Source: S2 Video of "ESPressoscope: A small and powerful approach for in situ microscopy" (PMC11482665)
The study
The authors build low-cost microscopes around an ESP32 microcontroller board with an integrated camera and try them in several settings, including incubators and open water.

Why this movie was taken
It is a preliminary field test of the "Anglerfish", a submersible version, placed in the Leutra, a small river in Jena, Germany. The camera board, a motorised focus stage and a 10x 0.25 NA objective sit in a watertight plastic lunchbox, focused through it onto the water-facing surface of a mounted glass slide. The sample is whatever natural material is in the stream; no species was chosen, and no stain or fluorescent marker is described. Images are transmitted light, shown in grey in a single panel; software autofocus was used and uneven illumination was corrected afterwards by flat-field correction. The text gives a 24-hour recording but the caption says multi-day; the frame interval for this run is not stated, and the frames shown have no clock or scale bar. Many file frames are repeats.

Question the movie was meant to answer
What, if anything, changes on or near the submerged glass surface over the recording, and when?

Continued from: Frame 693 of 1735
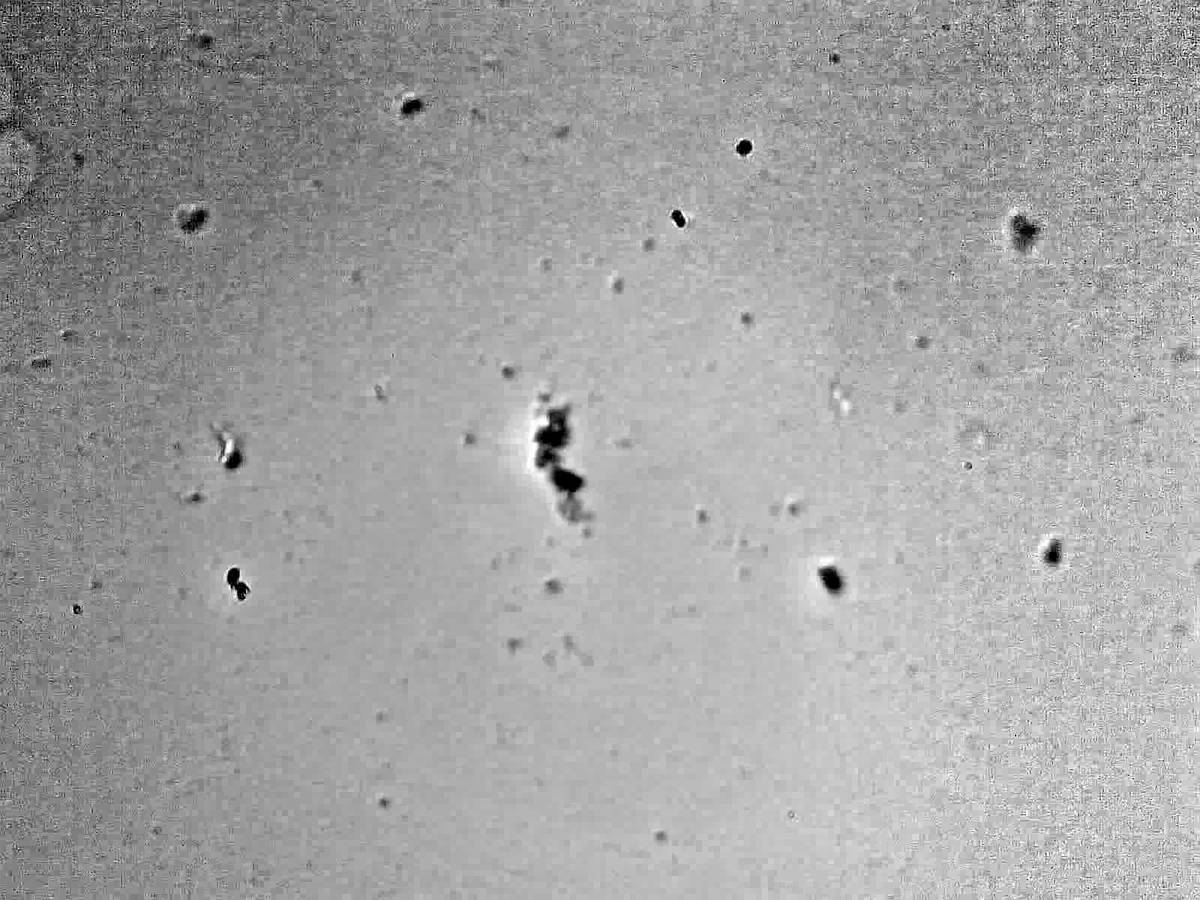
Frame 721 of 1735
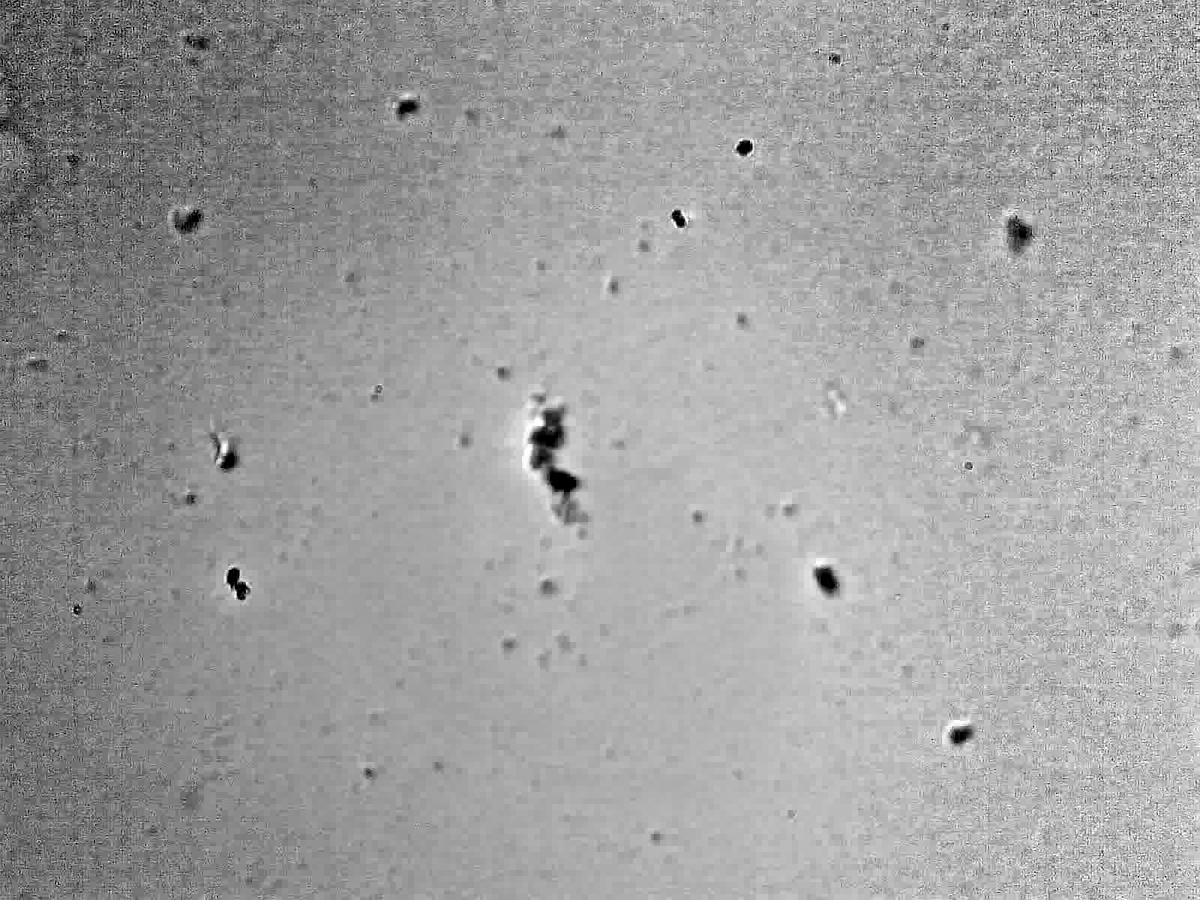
One compact body is now travelling across the glass by itself, the best candidate for a living occupant that stays on the surface. The body that came in from the right edge has not settled as a deposit. It works its way toward the lower edge, reversing sideways several times and changing orientation, in steps of about one to two of its own lengths, while the aggregate, flake and neighbouring grain barely drift. A crawling organism, perhaps a testate amoeba or a small grazer in a case, could wander like this. A grain rolled by eddies remains possible, since no appendages show.

A larger oval body with banded internal texture lies just below the aggregate, then a similar one farther toward the lower left, and both sites are soon empty. The texture suggests an organism, perhaps the kind seen earlier, swimming or carried past. A blurred body later appears at the lower right and is gone as quickly.

A small speck low on the slide steps upward midway and then stays. Two deep shadings pass without shifting the main deposits, weakening my earlier suggestion that dimming and rearrangement share a cause.

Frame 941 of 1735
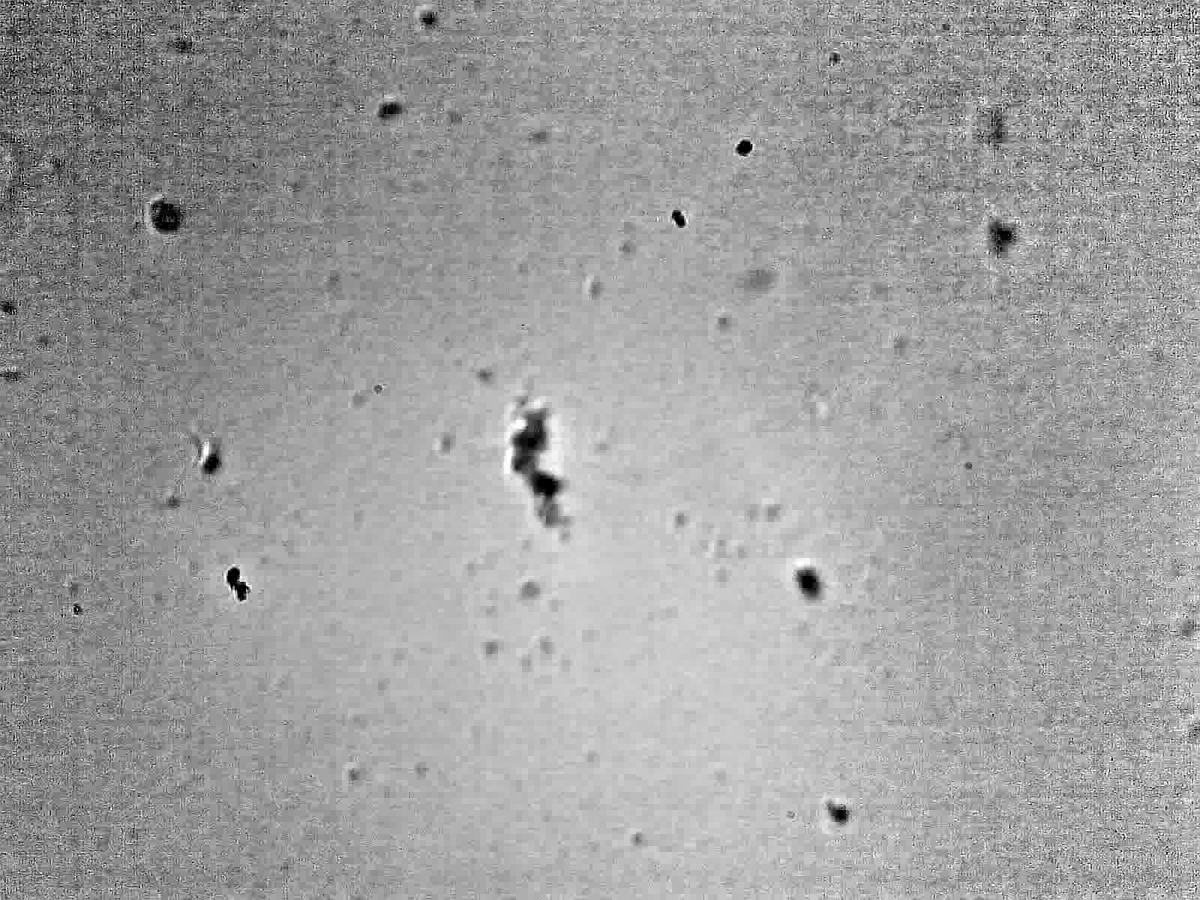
Compact bodies are again moving over the glass by themselves, strengthening the case for living occupants. The earlier wanderer continues to the lower right corner and leaves. A body of the same size then loops in and out at the right margin, and after a gap a third sighting comes from the lower edge. That one shifts leftward, climbs, pauses, then turns partly back down. Its path far exceeds the slow shared drift. Crawling by a small grazer or testate amoeba would fit, but the gaps leave it uncertain whether this is one individual, and a rolling grain remains possible.

Late in the interval a round, dark body appears beside the clump above the flake, and by the next sampled view it sits over the clump, where it stays. The clump therefore did not grow: a rounded cell or grain settled on it.

Another small body enters at the upper edge near the end and travels steadily rightward along it, dipping in and out of view. Brief dark particles beside the right-hand specks and the flake do not stay, and two blurred bodies appear only at the end, probably passing in the water. The aggregate remains firmly held, without visible film growth.

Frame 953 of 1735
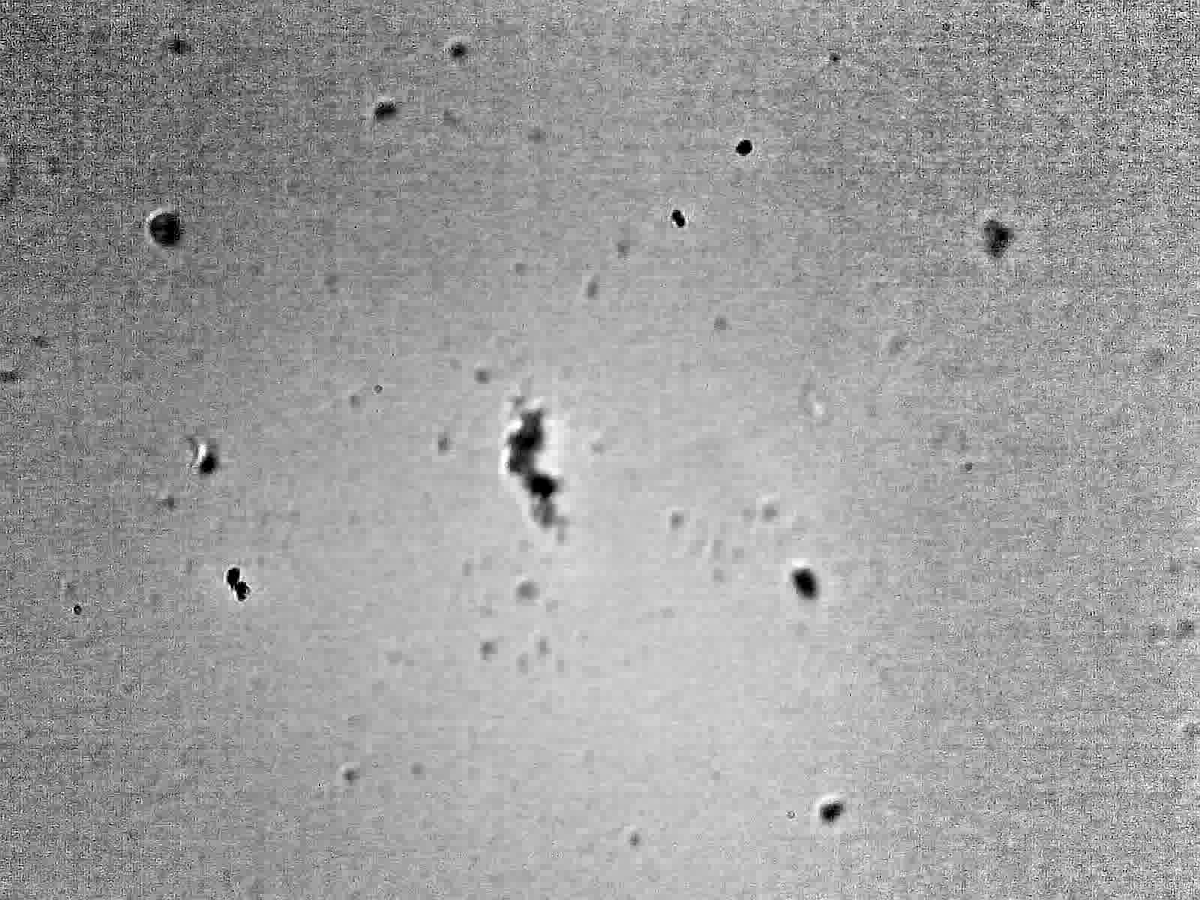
At least one body at the glass is moving on its own, which adds to the case for living occupants. The compact body near the upper edge first shifts right and up to the edge of the field, then turns back down, slows and almost stops, while the aggregate, flake and upper-right clump only creep sideways together. A steady current would not readily produce that reversal, so crawling by a small grazer or testate amoeba is plausible, although eddies could roll a grain this way and no appendages show.

The rounded body above the flake also shifts toward it, mostly late in the interval, while the flake barely drifts. It is therefore not rigidly fixed; it could be a cell beginning to creep, or a grain rolling on a loose attachment.

The compact body low on the slide, possibly the earlier wanderer, now moves little beyond the shared drift. The two blurred bodies at the right and centre vanish at once, supporting passage through the water. The main deposits show no growth or division.

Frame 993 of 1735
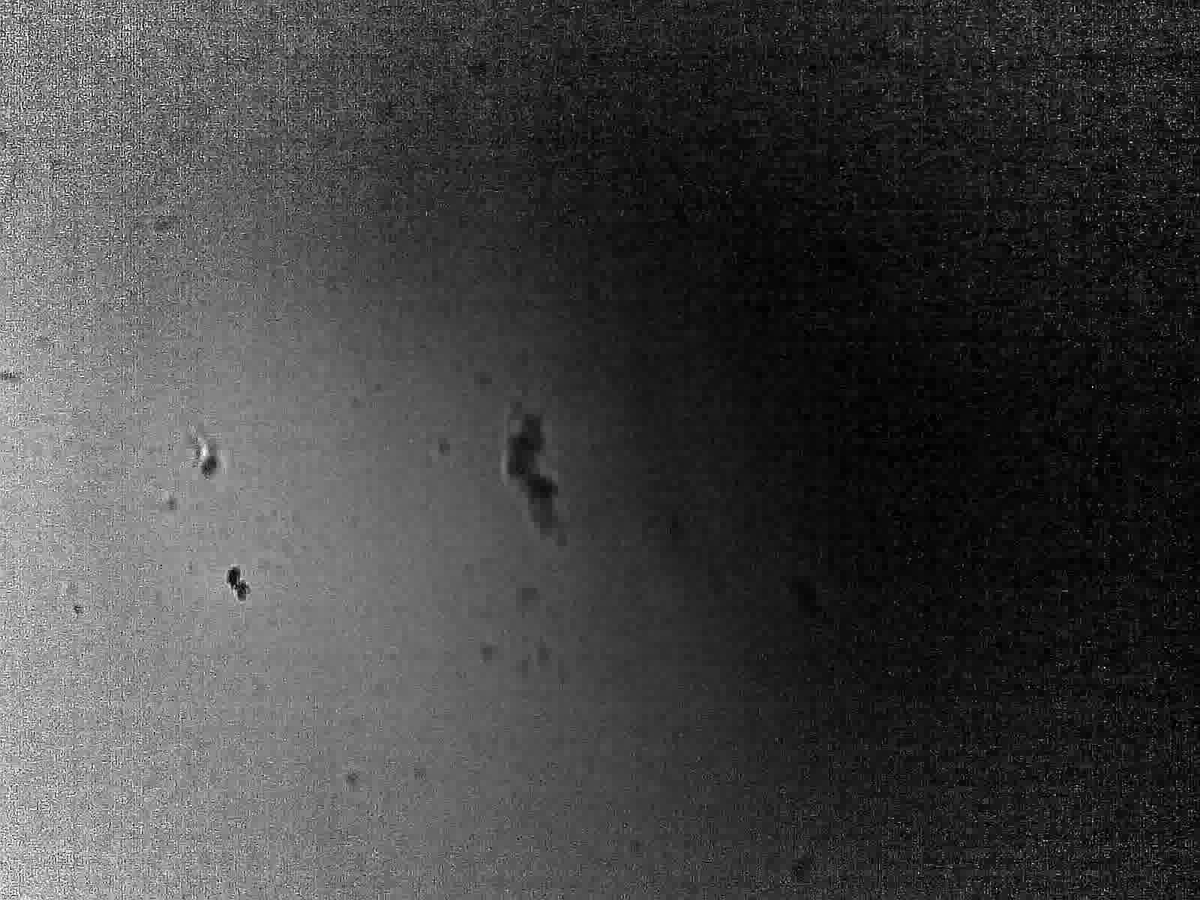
Several bodies are now moving independently over the glass, which makes uniform current a poor explanation and strengthens the case for living occupants. The compact body low on the slide travels left and up, nearly halts, then turns down and partly back right, changing orientation. A small body from the upper-right edge descends toward the upper-right clump, while one near the upper edge creeps down and then slows. The aggregate, flake and neighbouring grain barely move. Crawling ciliates, testate amoebae or small grazers could do this; local eddies rolling grains remain possible because no appendages show.

The rounded body above the flake stays put at first, then shifts up and away and is gone from the next view. A small, faint deposit remains at its old site, so it probably had settled over an existing clump, rather than being that clump turned over.

Two passing shadings leave the main deposits in place; what the last one hides cannot be called detached. No growing film is visible.

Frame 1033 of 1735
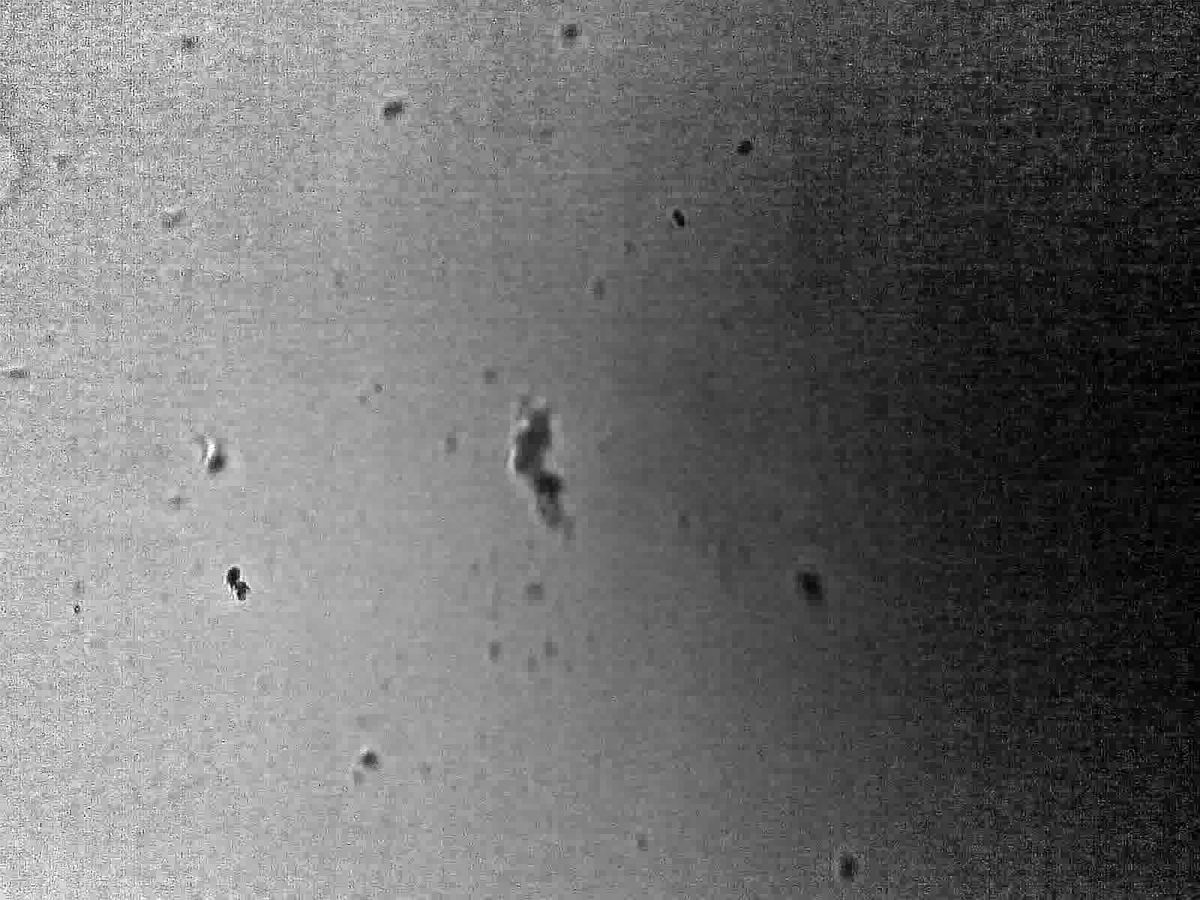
The slide is sorting its contents into firmly held deposits and a few mobile bodies. As the shading eases, the aggregate, flake and neighbouring grain reappear with only slight drift, so what the shadow hid was not stripped away. The dark body glimpsed within the right-hand shade lies where the upper-right clump stood before, so it is probably that clump, still attached.

The body near the upper edge climbs to the edge while shifting right, then turns back down farther along. The compact body low on the slide, probably the earlier wanderer, heads right and down, then up, pausing between moves. A third, dark body arrives abruptly just above a small speck low on the slide, shifts left, then back right. The speck is still there, so the arrival settled beside it; it did not grow from it.

All three tend rightward later on, which fits a current nudging loosely held grains and tempers my case for life. Their steps and turns are out of time with each other, though, so crawling protists or small grazers remain plausible. No appendages, division or spreading film is visible.

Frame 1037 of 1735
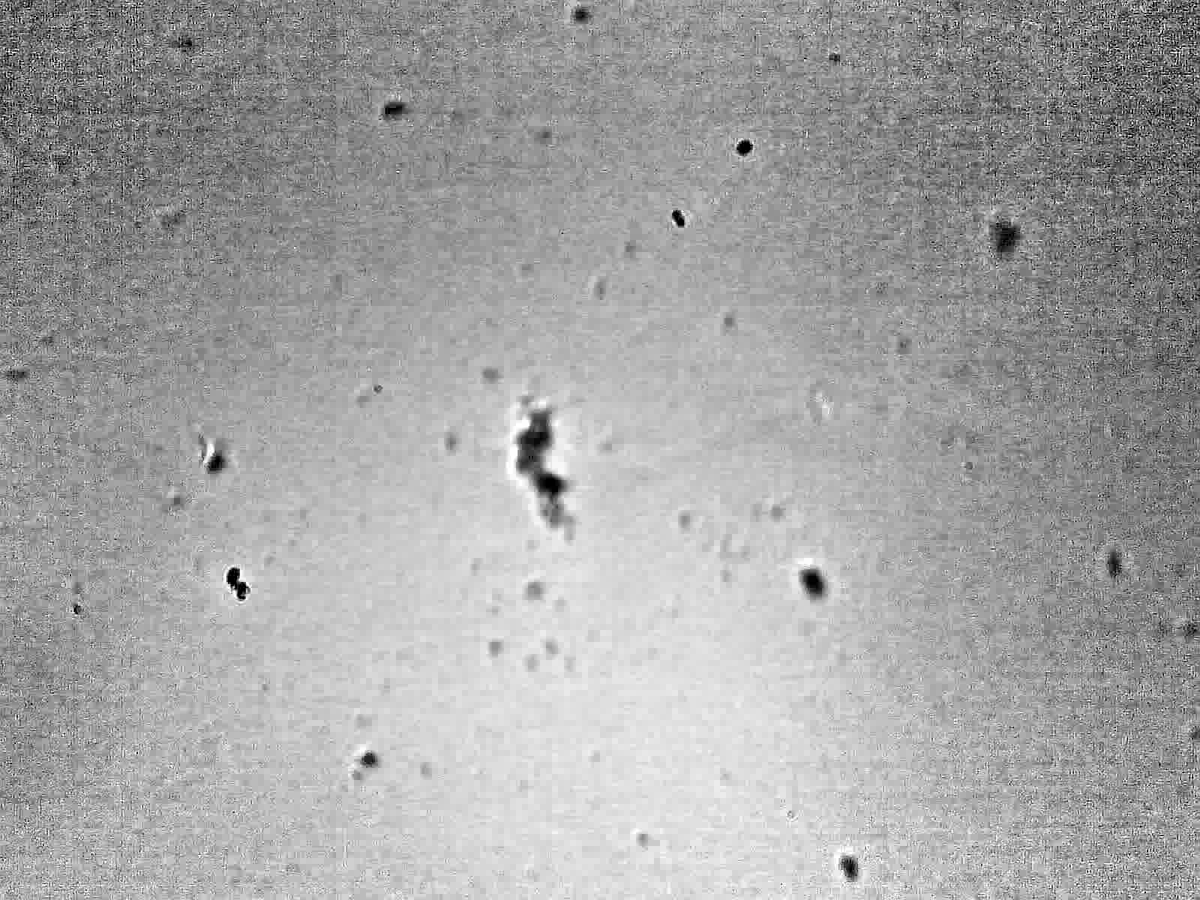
The attached deposits have come through the shading intact, and only one body clearly moves. As light returns to the right side, the upper-right clump and the fine specks beyond the large grain are visible again, so what the shadow hid was largely still attached. The aggregate, flake and large grain keep their places and outlines. They look darker, but that comes with the restored contrast and is not evidence of growth.

The body near the upper edge climbs toward the edge and slightly right again, while the compact body low on the slide and the dark arrival beside its speck stay almost still. A uniform current should have nudged all three, so this modestly favours independent crawling, although a grain gripped less firmly would also move alone.

An elongated dark body near the right edge is now clear. It lies well below where the small descending body vanished into the shade, in line with its course and at a distance that body's pace would cover, so it is probably the same one; its path through the shade cannot be followed. No spreading film or division is visible.

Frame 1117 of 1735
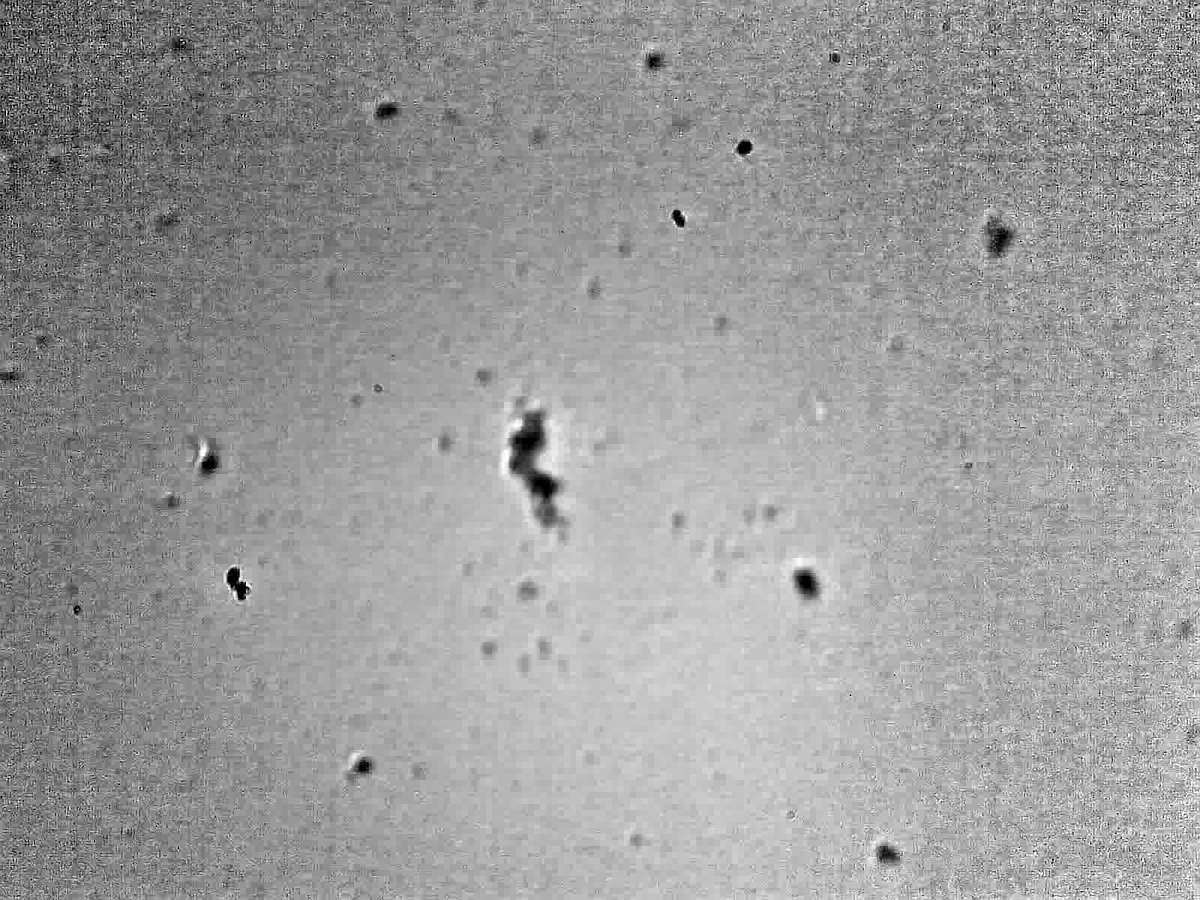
The slide again divides into anchored deposits and a few mobile bodies, and the mobile bodies are not moving as a group. The one near the upper edge descends in uneven steps, swinging to one side and back, then reverses and climbs toward the edge, ending farther right. The elongated body near the right edge instead heads downward in nearly every view, tilting as it goes, and leaves across the lower edge by about midway. The light is even as it leaves, so it really left the view, as a swimmer, crawler or loose particle could.

The compact body low on the slide first moves up and left, returns, lingers, then shifts right at the end, while the arrival beside its speck only rocks slightly. Opposite directions at the same moments argue against a uniform current. Crawling protists or small grazers are therefore plausible, but turbulence near the glass could still roll grains like this, and no appendages show.

Two brief darkenings pass, one almost complete, and the aggregate, flake, large grain and upper-right clump only creep sideways together, with no growth or spreading film visible.

